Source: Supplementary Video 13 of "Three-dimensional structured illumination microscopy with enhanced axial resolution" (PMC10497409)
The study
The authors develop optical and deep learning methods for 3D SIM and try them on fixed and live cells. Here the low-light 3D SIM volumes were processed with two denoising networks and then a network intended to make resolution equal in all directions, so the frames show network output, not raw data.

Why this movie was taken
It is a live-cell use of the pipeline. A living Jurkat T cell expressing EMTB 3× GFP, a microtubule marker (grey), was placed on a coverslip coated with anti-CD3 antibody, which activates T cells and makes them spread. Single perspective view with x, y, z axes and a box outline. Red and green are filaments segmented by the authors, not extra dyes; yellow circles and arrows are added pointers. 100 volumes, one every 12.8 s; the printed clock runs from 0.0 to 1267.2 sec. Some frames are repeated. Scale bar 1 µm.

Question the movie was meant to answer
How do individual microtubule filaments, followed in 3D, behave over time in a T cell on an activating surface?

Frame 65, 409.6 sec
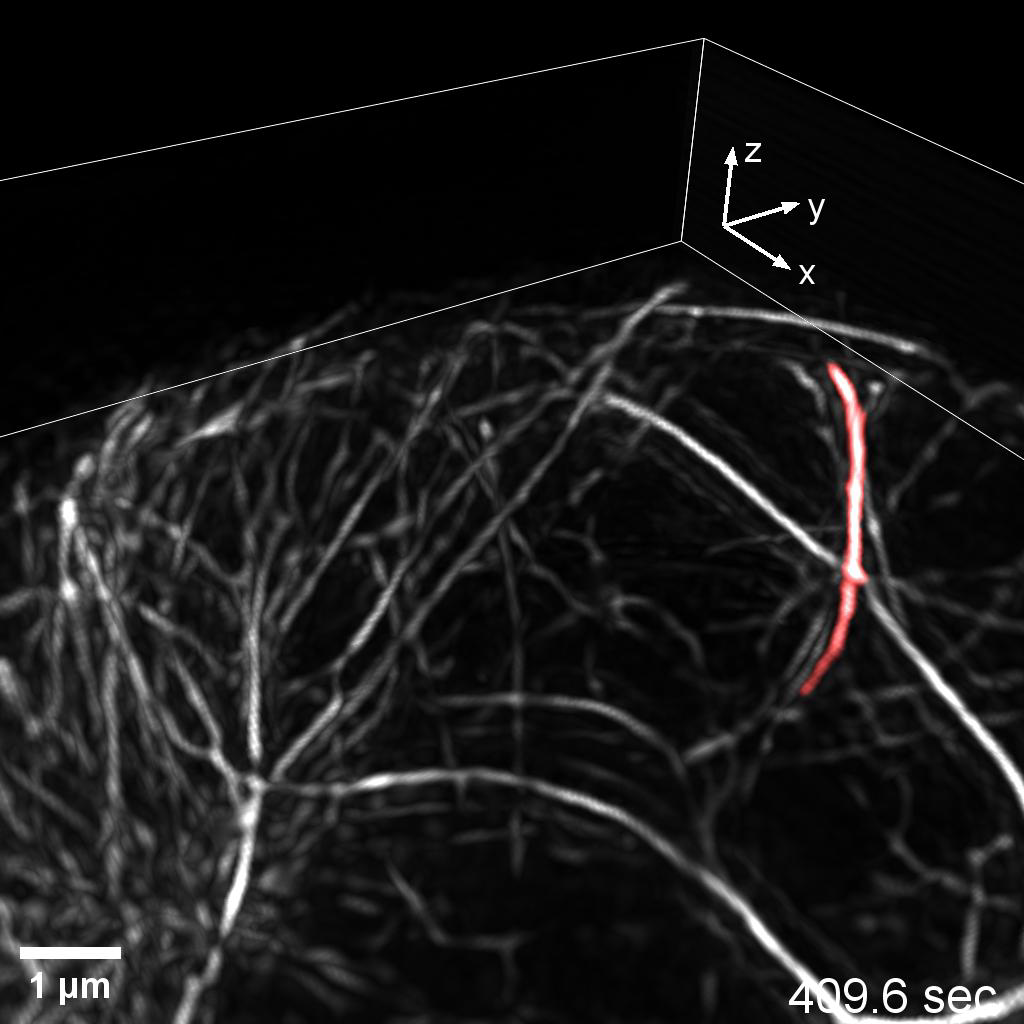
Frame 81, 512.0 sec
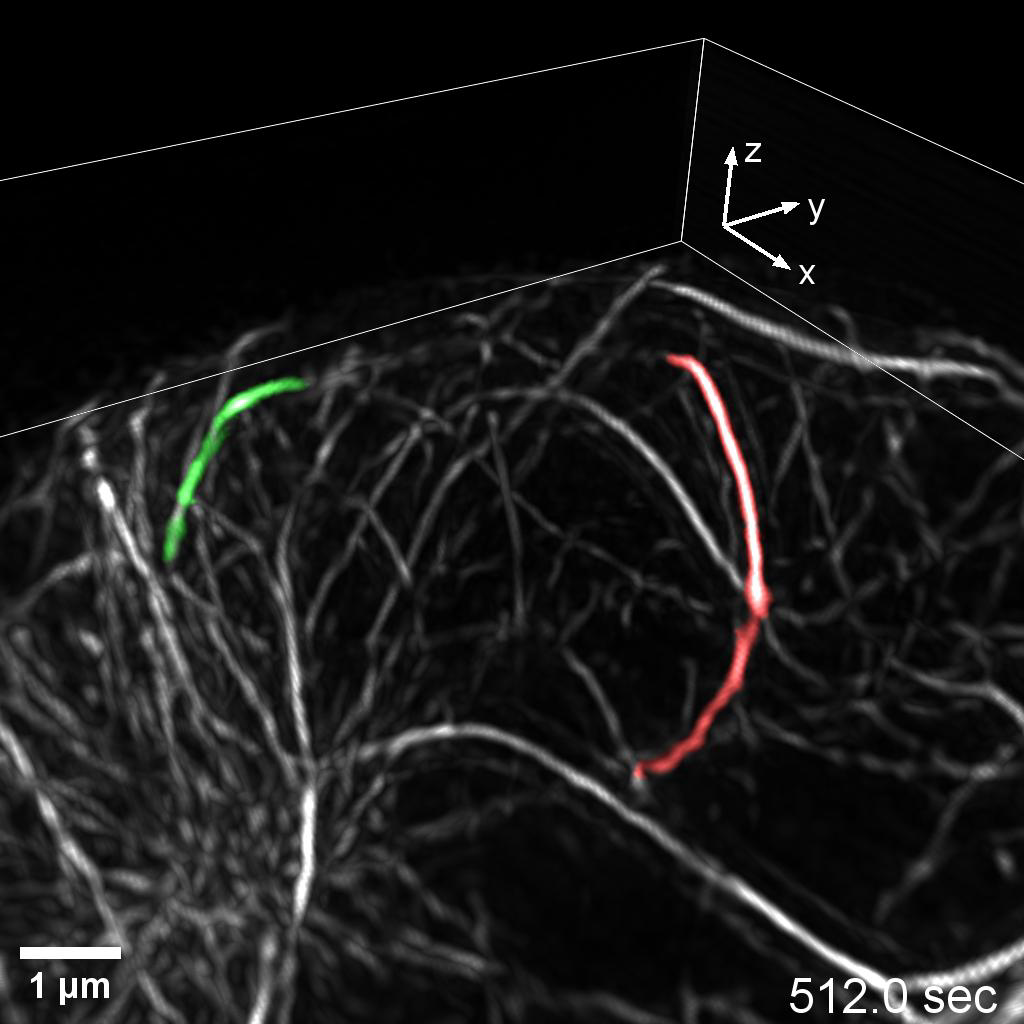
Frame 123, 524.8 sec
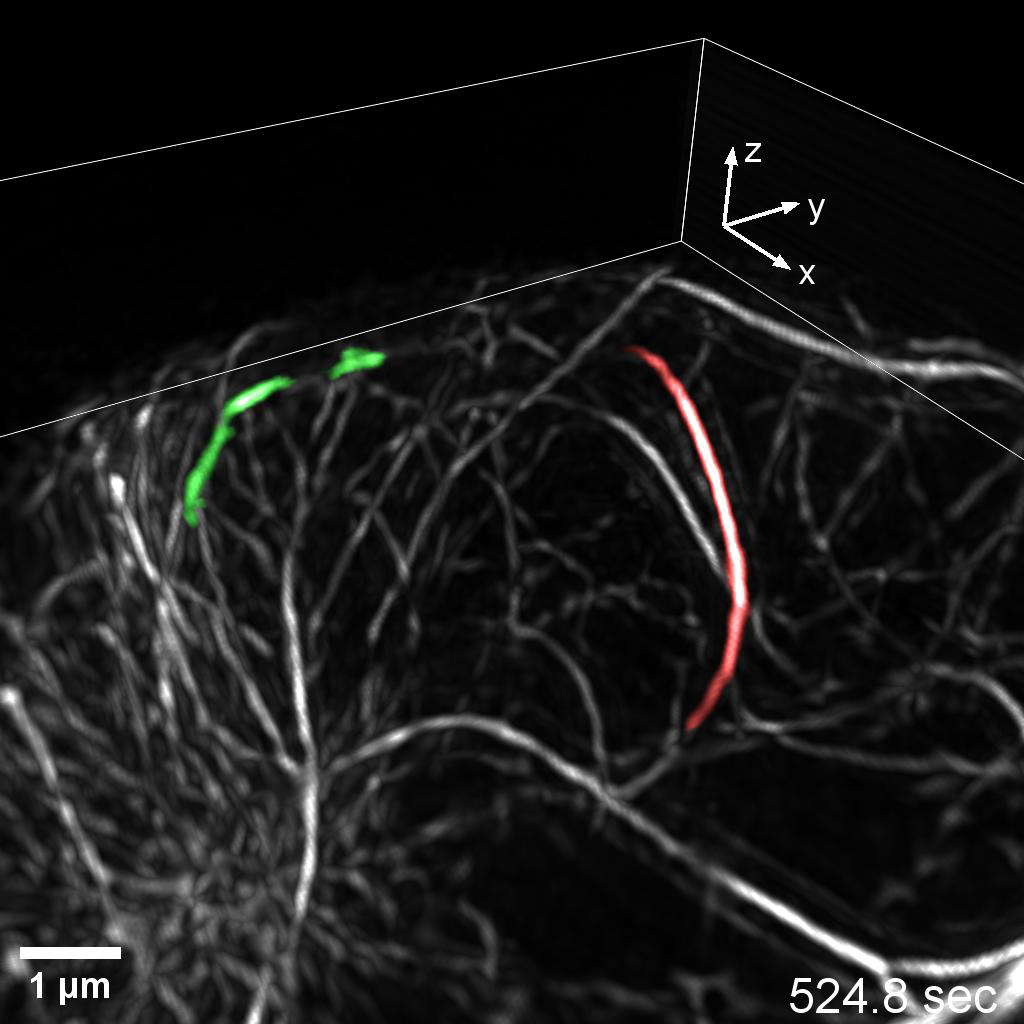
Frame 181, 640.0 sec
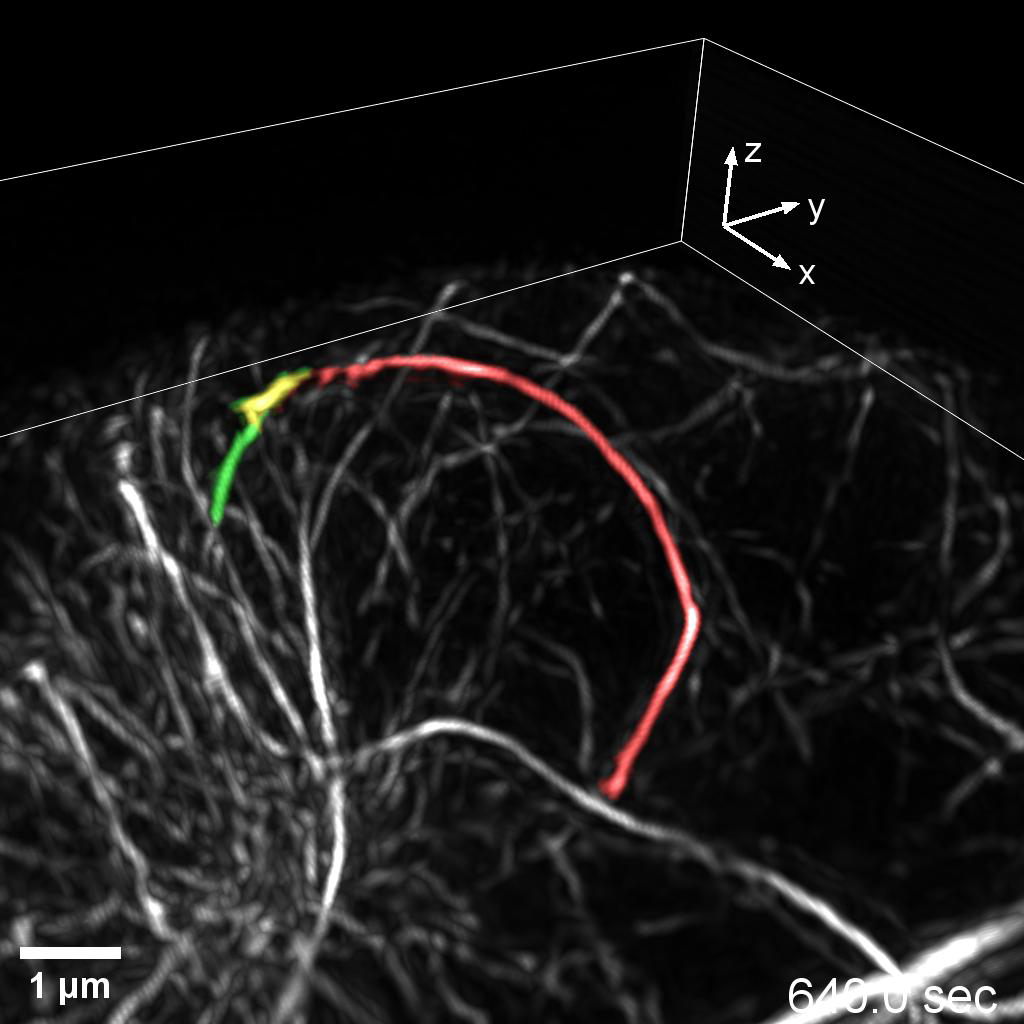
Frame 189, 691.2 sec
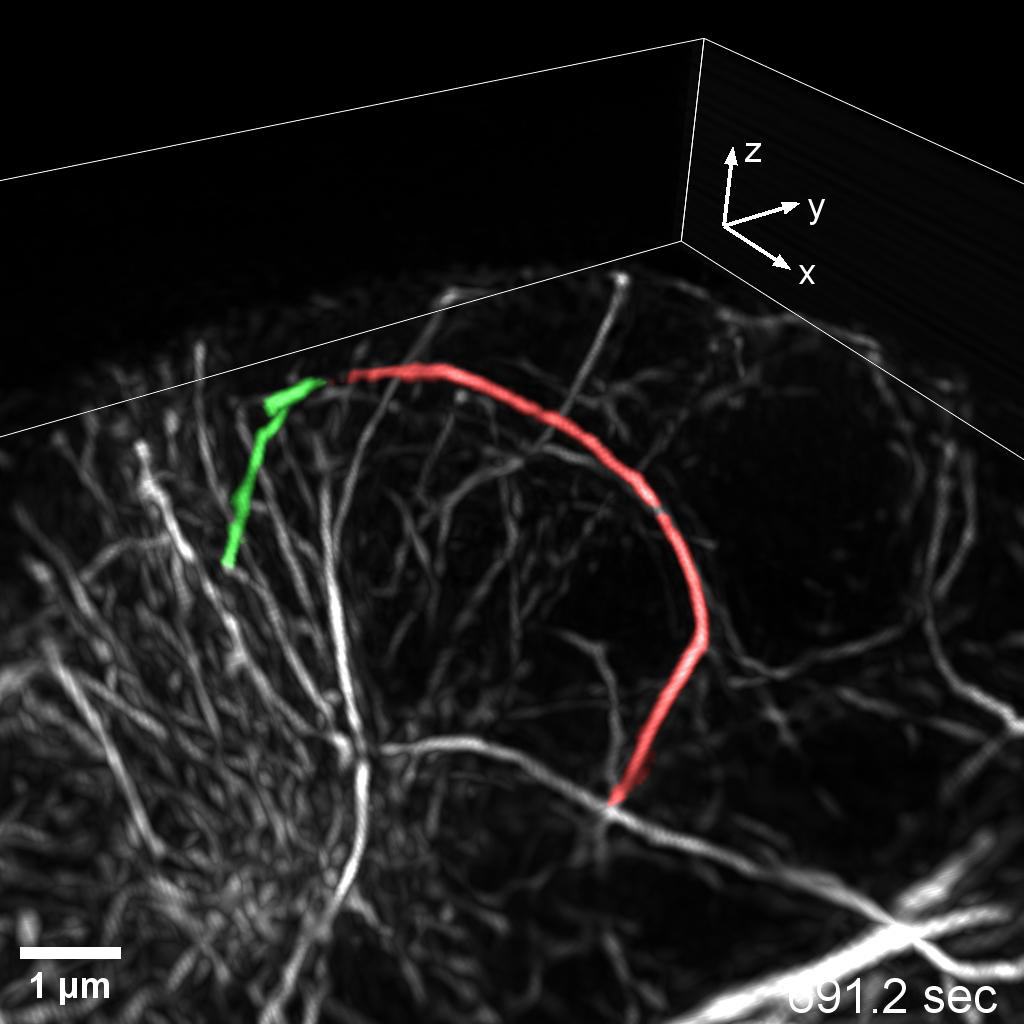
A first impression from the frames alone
One hinge point goes from crossing to kink to hook to the place where the filament trace ends. The filament crosses the thick bundle at 409.6 s, has a bright node there at 512 s, and is sharply kinked at nearly the same projected place from 627 to 704 s. The hook at 755.2 s forms there, and at 793.6 s the trace ends within roughly 0.3 µm of it, everything below having been lost. The notes treat these as separate events. One locally weakened or crosslinked point that bends first and then fails would link them. Elsewhere, microtubule lattices are known to be damaged at sharp bends and crossings. That this is the same material point is my inference.

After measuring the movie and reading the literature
A microtubule kinks, and later ends near there
In one activated T cell, a meeting place of several microtubules became a sharp bend in one of them, and that microtubule's trace later ended close to the bend; the movie cannot show whether a weak spot broke there, and of four bends marked by the authors only two were followed by such a loss.

What cannot be decided comes first. Whether the bend is a damaged or weakened spot that failed is untested: there is no damage or severing marker, polarity is unknown, and the images are network output with hand-made masks. The idea that a bend leads to loss also has a mixed count: of four bends marked by the authors in two cells, two were followed by a trace ending near them (yellow site in Video 15; 973 s bend in Video 16) and two were not.

The sequence itself is partly real, on one filament in one cell. At 345-450 s several strands, not just two, converge on a node. The authors' Video 15 shows it without tint and in two views, with a sphere they placed on this site. Between 448 and 512 s the partner bundle's lower half fades away from the node and its upper half lies down beside the traced strand (by eye). The filament is then smoothly curved at 525-614 s and sharply bent at 627-717 s, so the crossing and the kink are not shown to be one continuous hinge. The kink is not a projection effect.

From 704 to 755 s the junction sinks to the cell floor, and a second bend, the hook, appears there. Sphere-to-base distance, steady at 602-717 s, falls by about 1.1 µm, so the hook is not the earlier kink. But the upper corner, where the bright strand ends, lies about 2.7 µm along the path from the base, near the earlier 2.8-3.4 µm (my hand calculation), and the trace end at 781 s is beside that corner. One place on the filament could therefore be kink, upper corner and end. At 794 s the end is nearer the hook.

The lower segment roughly halved in brightness over about 50 s and did not snap; the upper strand also dimmed, less in that interval but more at 602-627 s. A faint strand outlived the mask.

I favour a junction carried inward and down, bending an anchored filament whose lower part then shortened or thinned (0.45). A single failing point is less likely (0.25), but not excluded. Fig. 6g already marks this site as buckling and Supplementary Fig. 20 shows contact, buckling and apparent depolymerisation in another cell. Bend-related breakage and severing at crossings are known. What is left as new is only that this filament's trace ended near its marked bend.

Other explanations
R1. One weakened or crosslinked point on the filament bends and then fails: about 0.25. For: kink at 602-717 s, upper corner at 755-768 s and trace end at 781 s are at compatible path lengths from the base (and my hand calculation); projected curvature of about 1.1-1.7 per µm is in the range quoted for breakage in cells (PMC9719553); 2 of 4 marked bends end this way. Against: 2 of 4 do not; smooth shape at 525-614 s breaks the link to the earlier crossing; the hook is a different bend; the lower segment faded over about 50 s, not in one step; PMC13159159 saw no lasting kinked state before breakage. No damage, repair or severing marker: weakness is untested.
R2. Ordinary shortening that stops near the node by chance or at neighbours, without the sinking junction mattering: about 0.15. Polarity unknown.
R3. Hand segmentation or identity switch: about 0.15 as the main story. The mask stops at 781 s where a faint strand remains; at 819-858 s its end jumps between strands; several strands share the node.
R4. Pure projection: largely excluded for the kink, seen in two views; part of the apparent shortening in the main view is projection.

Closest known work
Nearest: PMC10497409 (source; opened): same site marked as buckling, and contact-buckle-depolymerise in another cell; it does not link kink and loss on this filament.
PMC9719553 (opened): breaking rate rises exponentially with curvature, mostly after pinning; quotes breaks in cells at 1.4-1.5 per µm. Taxol-stabilised gliding microtubules, no junction.
PMC13159159 (opened): kinesin-driven buckling damages and breaks microtubules at high curvature, rare breaks in PtK2 cells; no intermediate kinked state before breakage.
PMC10095862 (opened): review; katanin severs plant crossovers, and tubulin is incorporated at crossovers in PtK2 cells.
PMC7280784 and PMC7817182 (not opened; abstract openings only): lattice repair by CLASP; T-cell microtubule length and centrosome movement.
LEFT AS NEW: only that, on this one filament, the trace ends near the bend the authors had marked.

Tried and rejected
A check gave no output; redone in a check. The global curvature maximum often picked the mask's low tip, so a restricted window was used; before about 512 s and after 781 s it does not reliably contain the node. Lower-segment intensities at 512-576 s are discarded because the sampling line missed the curved strand. My first reading, that the 1.1 µm fall in sphere-to-base distance refutes any fixed point, is withdrawn: it refutes the sphere and hook, not the upper corner. A brightness step as the cause of the kink is also dropped. Not run: 3D curvature on raw volumes (not available), a measured profile of the partner's retreat, and a repeat of the upper-corner calculation by script. Main movie and Video 15 were not pooled (5.9 px misfit). Searches 23-25, 30, 31, 34, 35 (titles and abstracts) found no paper following one T-cell microtubule from crossing to kink to loss.

